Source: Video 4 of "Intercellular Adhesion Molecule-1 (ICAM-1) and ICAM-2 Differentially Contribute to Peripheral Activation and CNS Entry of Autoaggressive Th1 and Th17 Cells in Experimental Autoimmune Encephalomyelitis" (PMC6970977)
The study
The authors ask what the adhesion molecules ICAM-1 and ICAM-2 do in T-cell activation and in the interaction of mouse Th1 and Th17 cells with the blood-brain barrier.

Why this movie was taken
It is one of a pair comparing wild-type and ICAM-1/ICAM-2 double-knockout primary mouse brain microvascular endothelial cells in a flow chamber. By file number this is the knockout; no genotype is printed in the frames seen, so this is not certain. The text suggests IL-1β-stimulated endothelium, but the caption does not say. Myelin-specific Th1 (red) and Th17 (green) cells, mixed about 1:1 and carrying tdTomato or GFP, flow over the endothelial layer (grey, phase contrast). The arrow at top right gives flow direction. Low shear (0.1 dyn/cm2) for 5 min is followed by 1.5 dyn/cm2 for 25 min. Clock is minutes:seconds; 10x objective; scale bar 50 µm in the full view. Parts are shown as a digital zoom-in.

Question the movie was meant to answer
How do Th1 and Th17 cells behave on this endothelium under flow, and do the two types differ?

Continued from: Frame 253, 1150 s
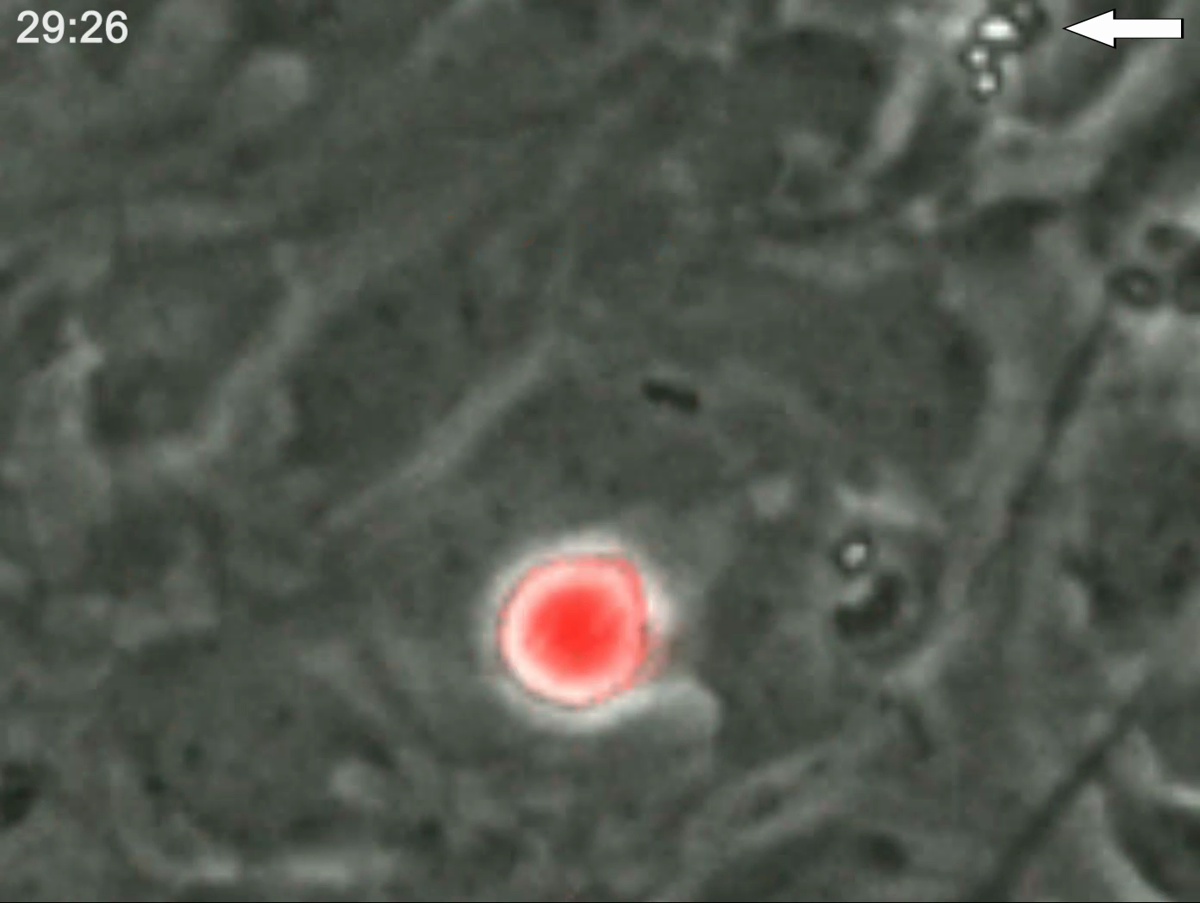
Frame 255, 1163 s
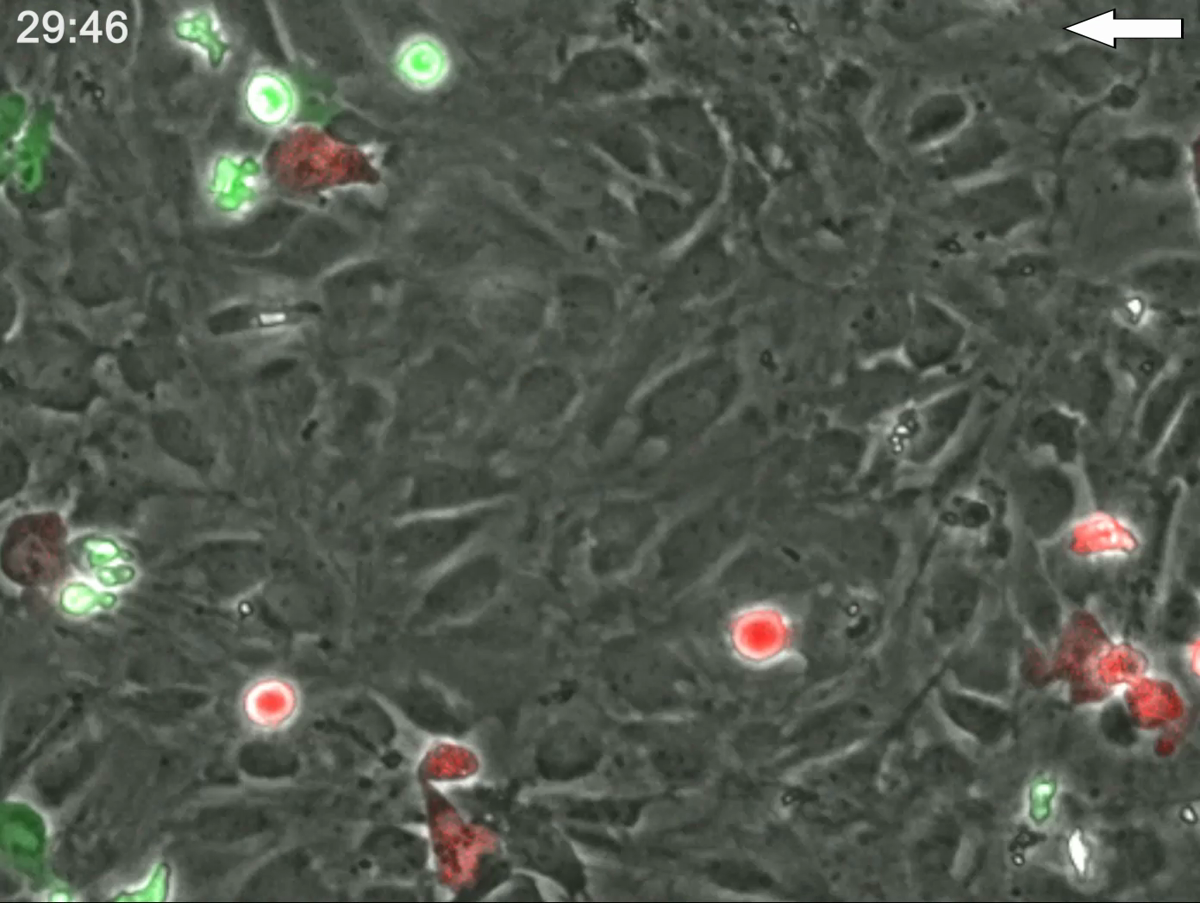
The anchored Th1 cell begins another weak protrusion while its body stays put. By 29:36 the upstream bulge has lengthened slightly and carries tdTomato, so it is the T cell's own protrusion, supporting my guess of renewed probing. The full halo persists at 29:46, so the cell remains above the monolayer at the end of the flow period.

The wider view shows that its neighbours have had different fates. Some Th1 and Th17 cells are broad, dim and phase-dark, probably flattened beneath the endothelium, although spreading on top or damage could look similar. Others are round and bright, or lobed but still on the surface. The endothelial sheet has no obvious large gaps.

Losing ICAM-1 and ICAM-2 therefore probably makes crawling inefficient rather than blocking every crossing; cells that arrest near a permissive site may need little travel. This selected field shows no clear Th1–Th17 difference.

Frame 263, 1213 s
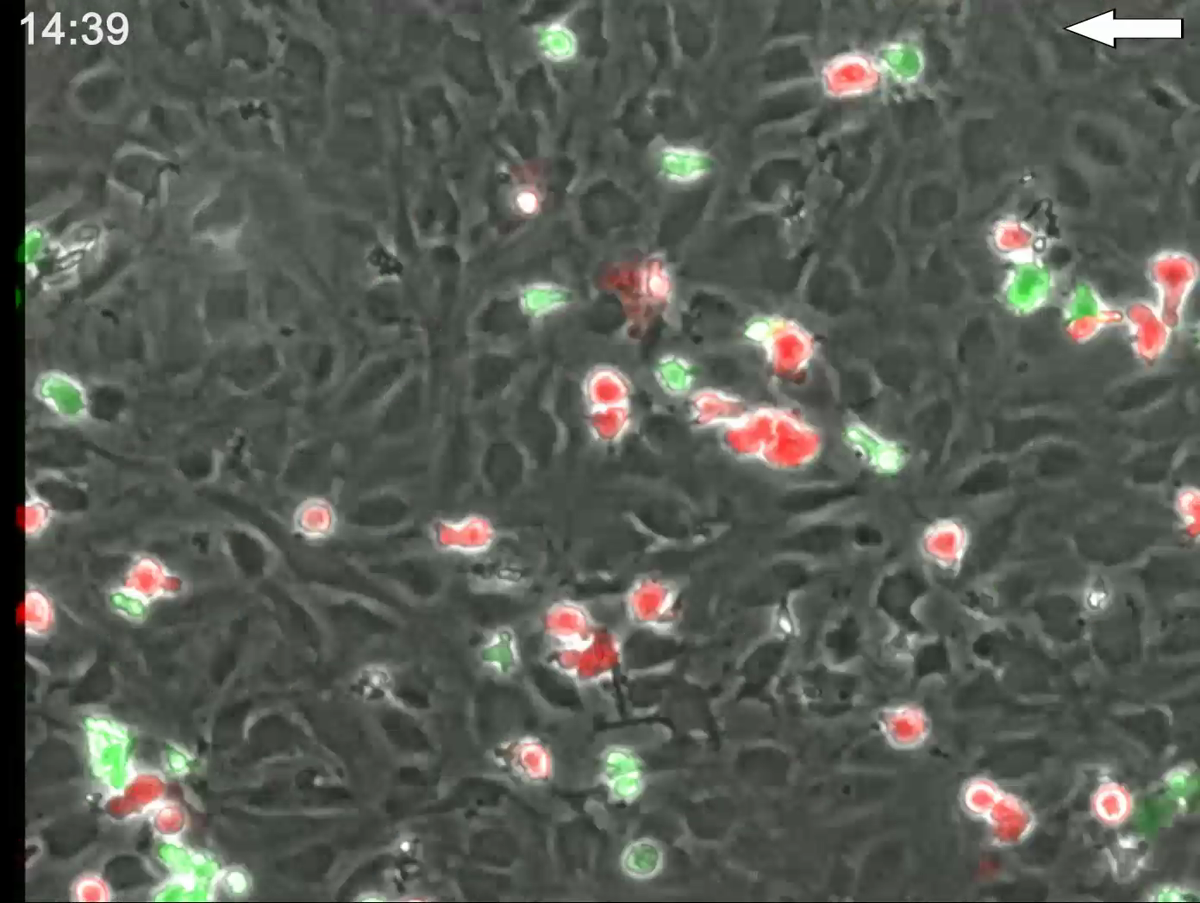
The T cells end the flow period as a thinner surface population, with more cells apparently beneath the endothelium. At 29:56 many round or lobed Th1 and Th17 cells still hold on, alongside scattered broad, dim, phase-dark cells, mostly Th1. The recording then returns to 13:39, replaying frames already seen at 13:46 with the clock set 7 s earlier; there, bright surface cells are more numerous and such flattened forms scarcer. Detachment and slow diapedesis together probably account for that difference.

In the replayed stretch, a loose mixed Th1–Th17 group slides downstream by about 90 µm in one 10 s step and about 140 µm in the next, and has left by 14:09. At roughly 9–14 µm/s it is much too fast for crawling, so shear is carrying it. Nearby attached cells stay put. One Th1 cell spreads a broad, dim sheet beside its bright body by 14:29–14:39, and a neighbour shows a smaller dim patch. This is probably the partial diapedesis described earlier, seen again, so it adds no new crossing. Some cells probably cross using ligands other than ICAM-1 and ICAM-2.

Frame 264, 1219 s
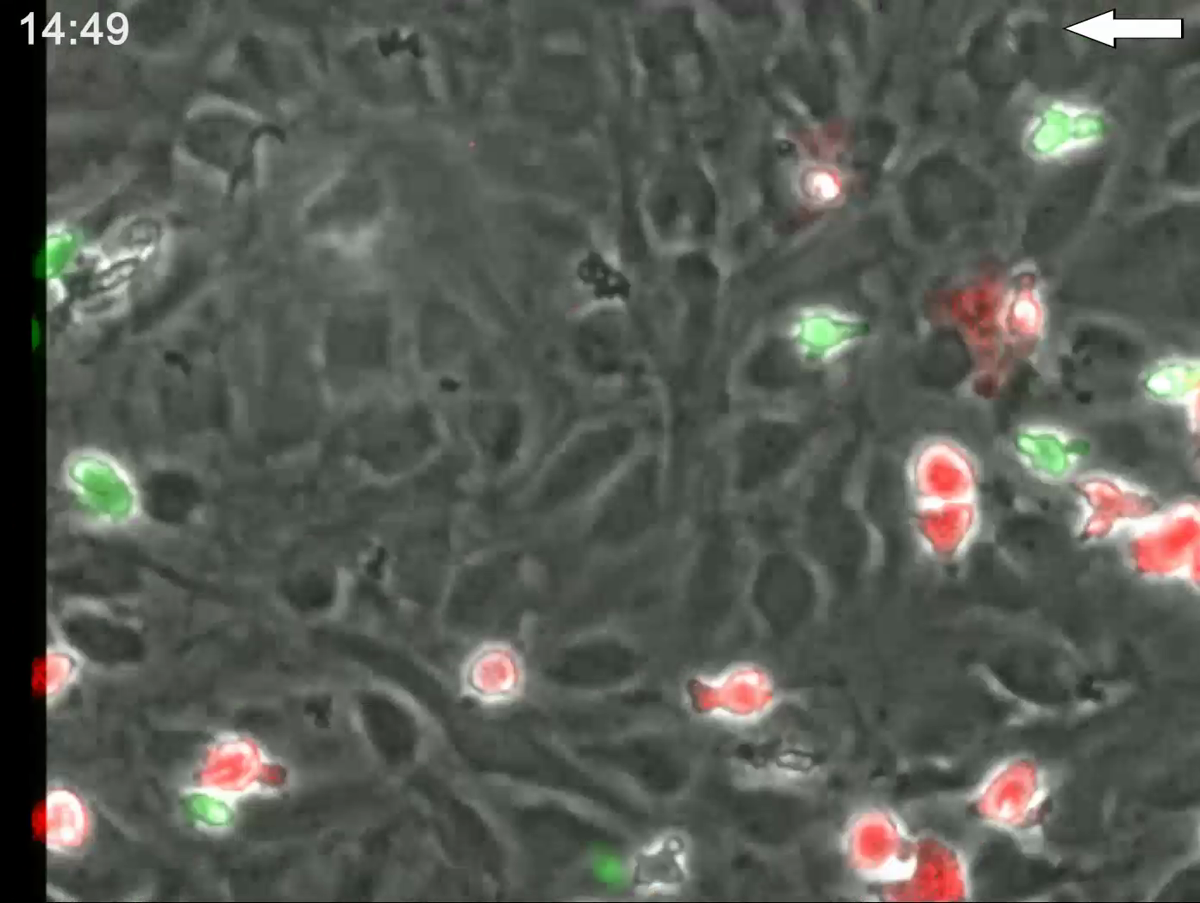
Two Th1 cells are held part-way through what looks like diapedesis, and the closer view separates their two compartments. One keeps a small, bright body above the monolayer beside a broad, dim, lobed sheet that appears to lie beneath it. The other has dim tdTomato on more than one side of its bright body, as if spreading outward below a narrow passage. Allowing for the zoom, neither changes much in these 10 s, so emptying the body through the endothelium is probably the slow step. Nuclear squeezing could limit it, but the nucleus is not visible.

A dim, irregular Th17 cell near the adherent Th1 cells was in place at 14:39. By 14:49 it has probably slid downstream by about two to three cell lengths, its GFP ahead of its phase outline because it moves between exposures. That is too fast for crawling, so its bonds have likely given way to shear. Most neighbours stay put, including Th17 cells with short projections, so loss is selective.

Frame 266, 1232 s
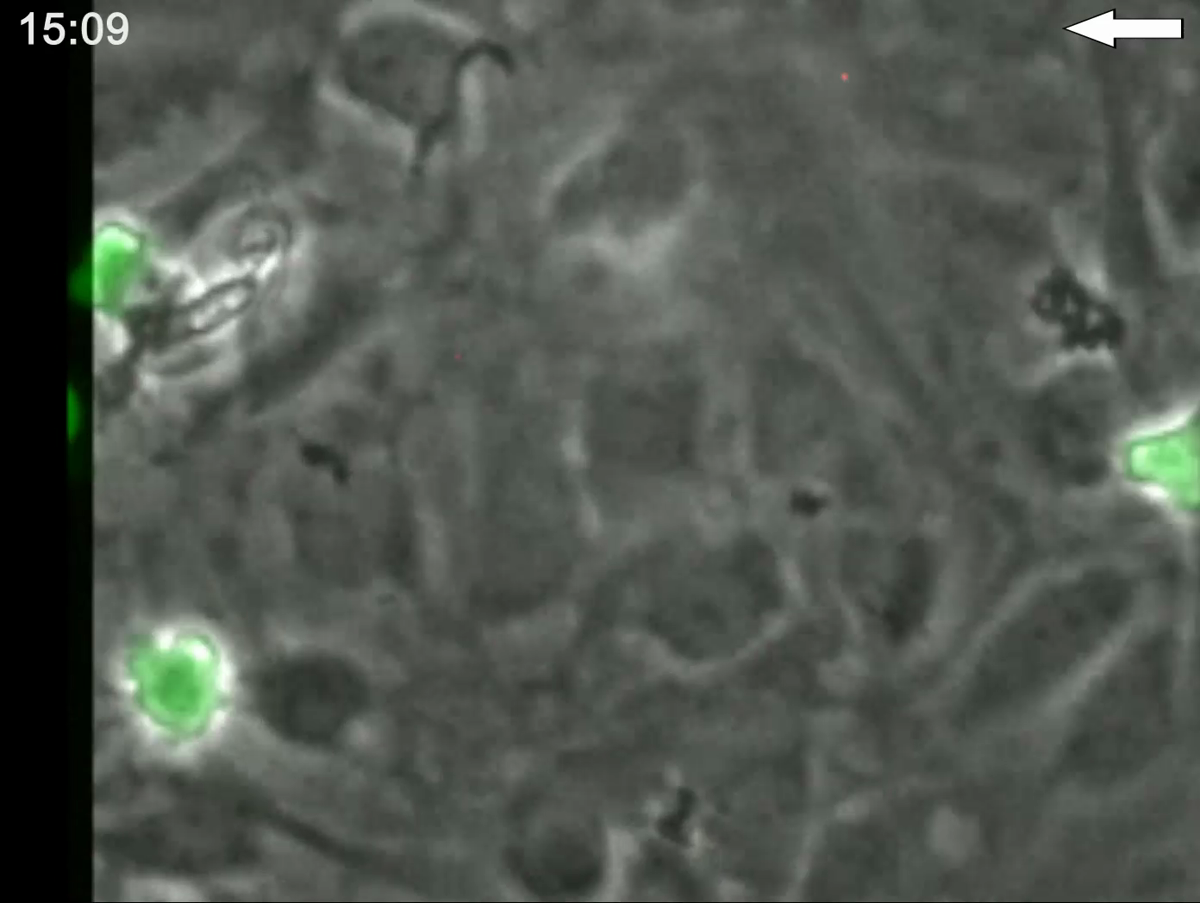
The two Th17 cells show different balances between anchorage and flow. The downstream Th17 cell holds its site while its cortex remodels. It changes from an oblique oval at 14:49 to a rounder body with a scalloped edge by 15:09, moving little relative to the dark endothelial profile beside it. The small lobes are probably actin-driven probing without a stable leading edge. The halo is complete and no dim GFP sheet spreads beside the body, so diapedesis has not begun visibly.

Further upstream, a Th17 cell appears about two cell lengths farther downstream at 14:59, with pointed projections, and roughly one more by 15:09. If it is the cell that had a short tail at 14:49, its move is too fast for crawling, so shear probably dragged it in steps as bonds broke and re-formed. A projection is therefore no guarantee of secure attachment, which qualifies my last note. The endothelium shows no visible gap opening.

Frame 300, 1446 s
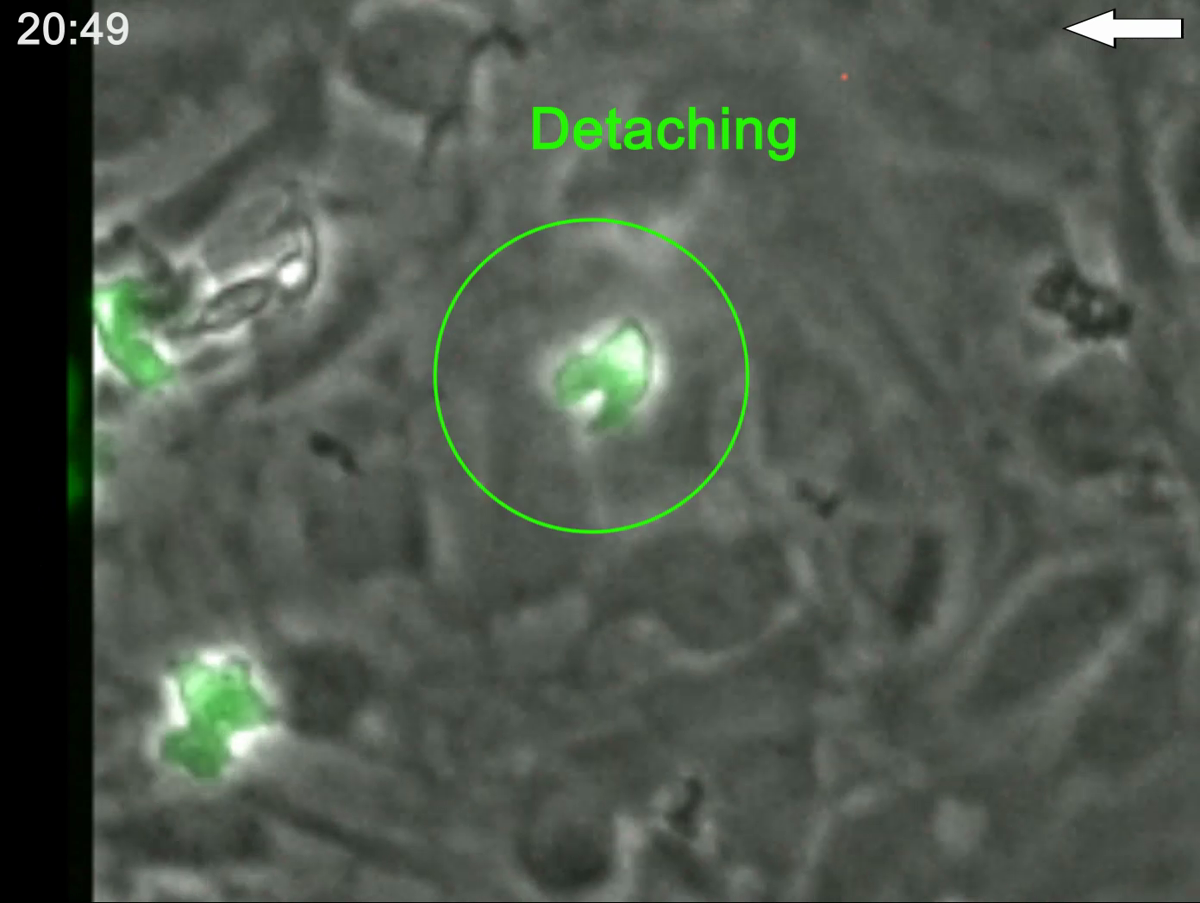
The Th17 cells are failing to turn contact into stable anchorage, and whole groups form and fall apart on one patch of endothelium. The Th17 cell that had been slipping is carried downstream at 15:29, holds at 15:39, and is joined at 15:59 by another Th17 and a Th1 cell arriving with the flow. By 16:59 the Th1 cell bridges two Th17 cells. At 17:29 the Th1 and one Th17 cell are swept off together, fluorescence ahead of their phase outline. A newly arrived Th17 cell then joins the one left behind. Of this new pair, the downstream member separates at 20:09 and is carried tens of micrometres by 20:29, leaving the view by 20:39. The remaining Th17 cell is lobed and has begun to slip by 20:49. No flat patch is left behind, so these cells detached rather than crossed.

The authors label this "Detaching". Without ICAM-1 and ICAM-2, poor LFA-1 traction probably leaves α4β1–VCAM-1 bonds to yield under shear.

The downstream Th17 cell briefly gains Th17 neighbours at 15:49–16:09, loses them by 16:19, then stretches and becomes two-lobed while shifting less than a cell length. Anchorage therefore varies within the Th17 subset, and neither site shows a crossing.

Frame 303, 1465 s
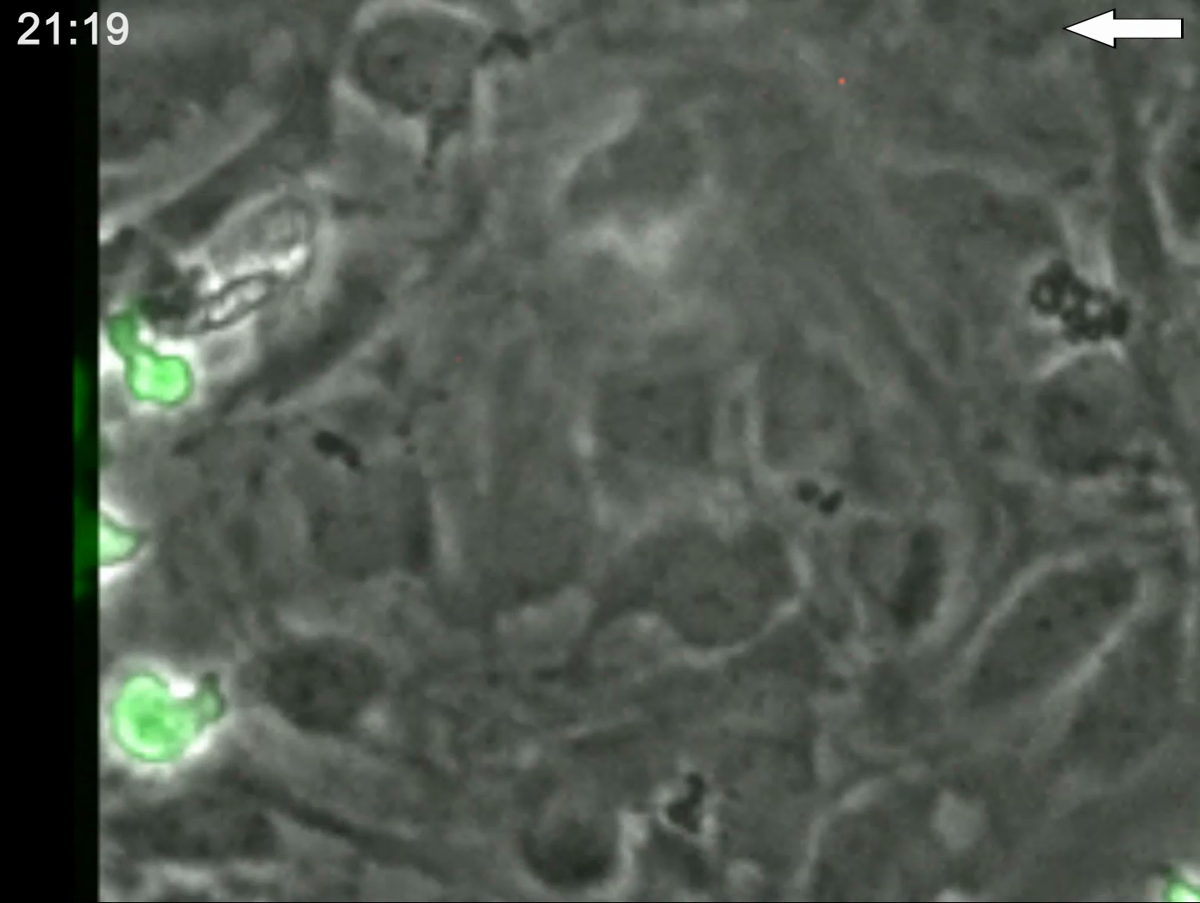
The circled Th17 cell loses its anchorage at 1.5 dyn/cm2, but in stages rather than in one clean release. It moves about 25 µm, two cell lengths, downstream by 20:59 and roughly 30 µm more by 21:09; by 21:19 only a pointed tail remains at the edge of the view. A free cell beside the wall would probably travel far beyond this field in 10 s, so at 2–3 µm/s some bonds must still be breaking and re-forming as flow drags it. Its changing points may be tethers or failed protrusions; brief defocus hides their detail. It leaves no flattened GFP patch, so it did not cross here.

The downstream Th17 cell keeps its grip, shifting only about half a cell length. It goes from two lobes to a bright, round body with a small knob upstream, perhaps a uropod or trailing tether under tension. Without ICAM-1 and ICAM-2, VCAM-1 may hold such cells without supporting crawling. Equal shear thus yields different fates within the Th17 subset.

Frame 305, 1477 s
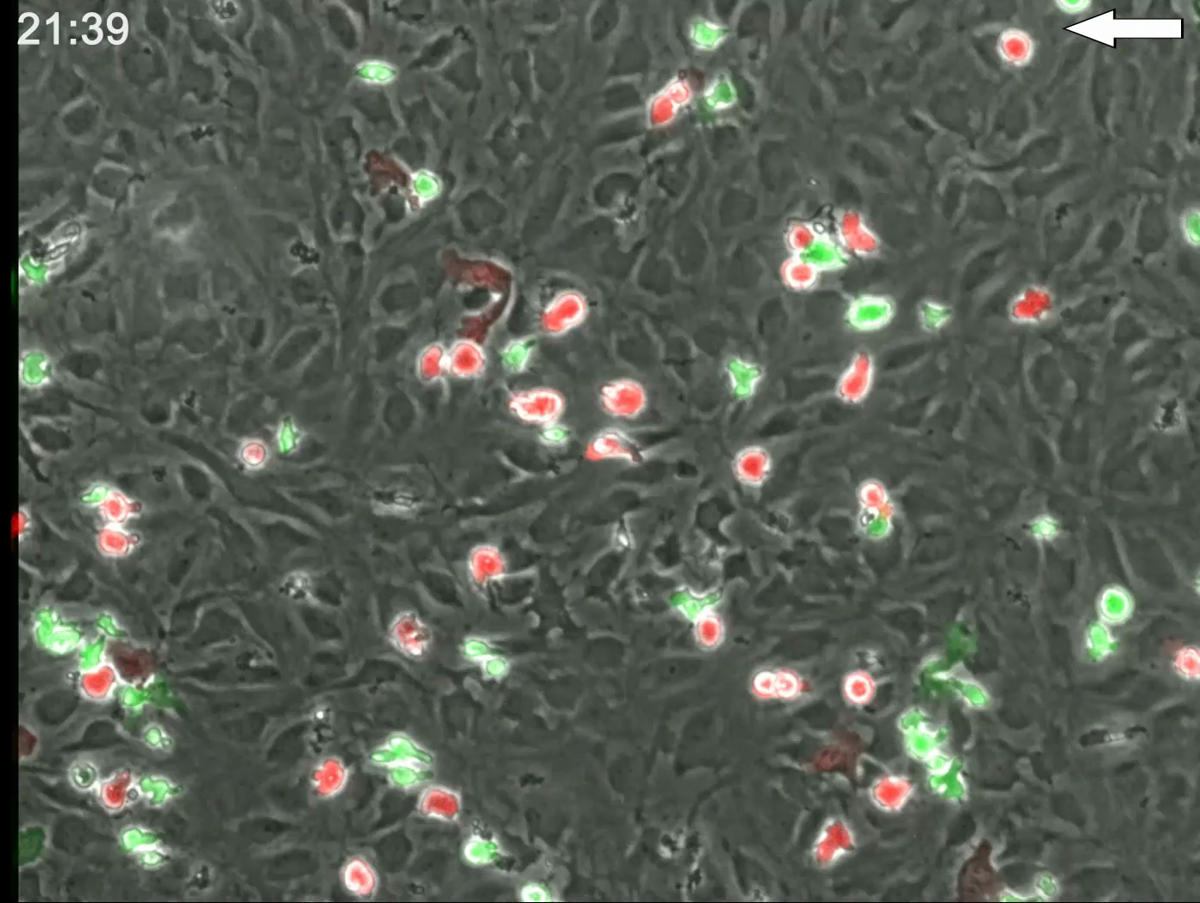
The Th17 cell that had been slipping is gone from its last site by 21:29, leaving no dim GFP patch, which fits shear removal rather than crossing. The other downstream Th17 cell holds through 21:39, still bright, so it has gained adhesion but not passage.

The wider view shows transmigration continuing elsewhere. Dim, phase-dark tdTomato marks Th1 cells probably spread beneath the endothelium; one long profile, or two joined ones, curves around what may be an endothelial cell body, as if moving through the narrow subendothelial space. Beside a round Th17 cell, a Th1 sheet with a tiny bright remnant at 21:29 shows none by 21:39, perhaps the last of its body being drawn through, although the neighbour could hide it.

Several Th17 cells also form dim patches, so crossing is less Th1-biased than my 1213 s note implied. Poor crawling and detachment thus coexist with a smaller ICAM-1/ICAM-2-independent crossing route.

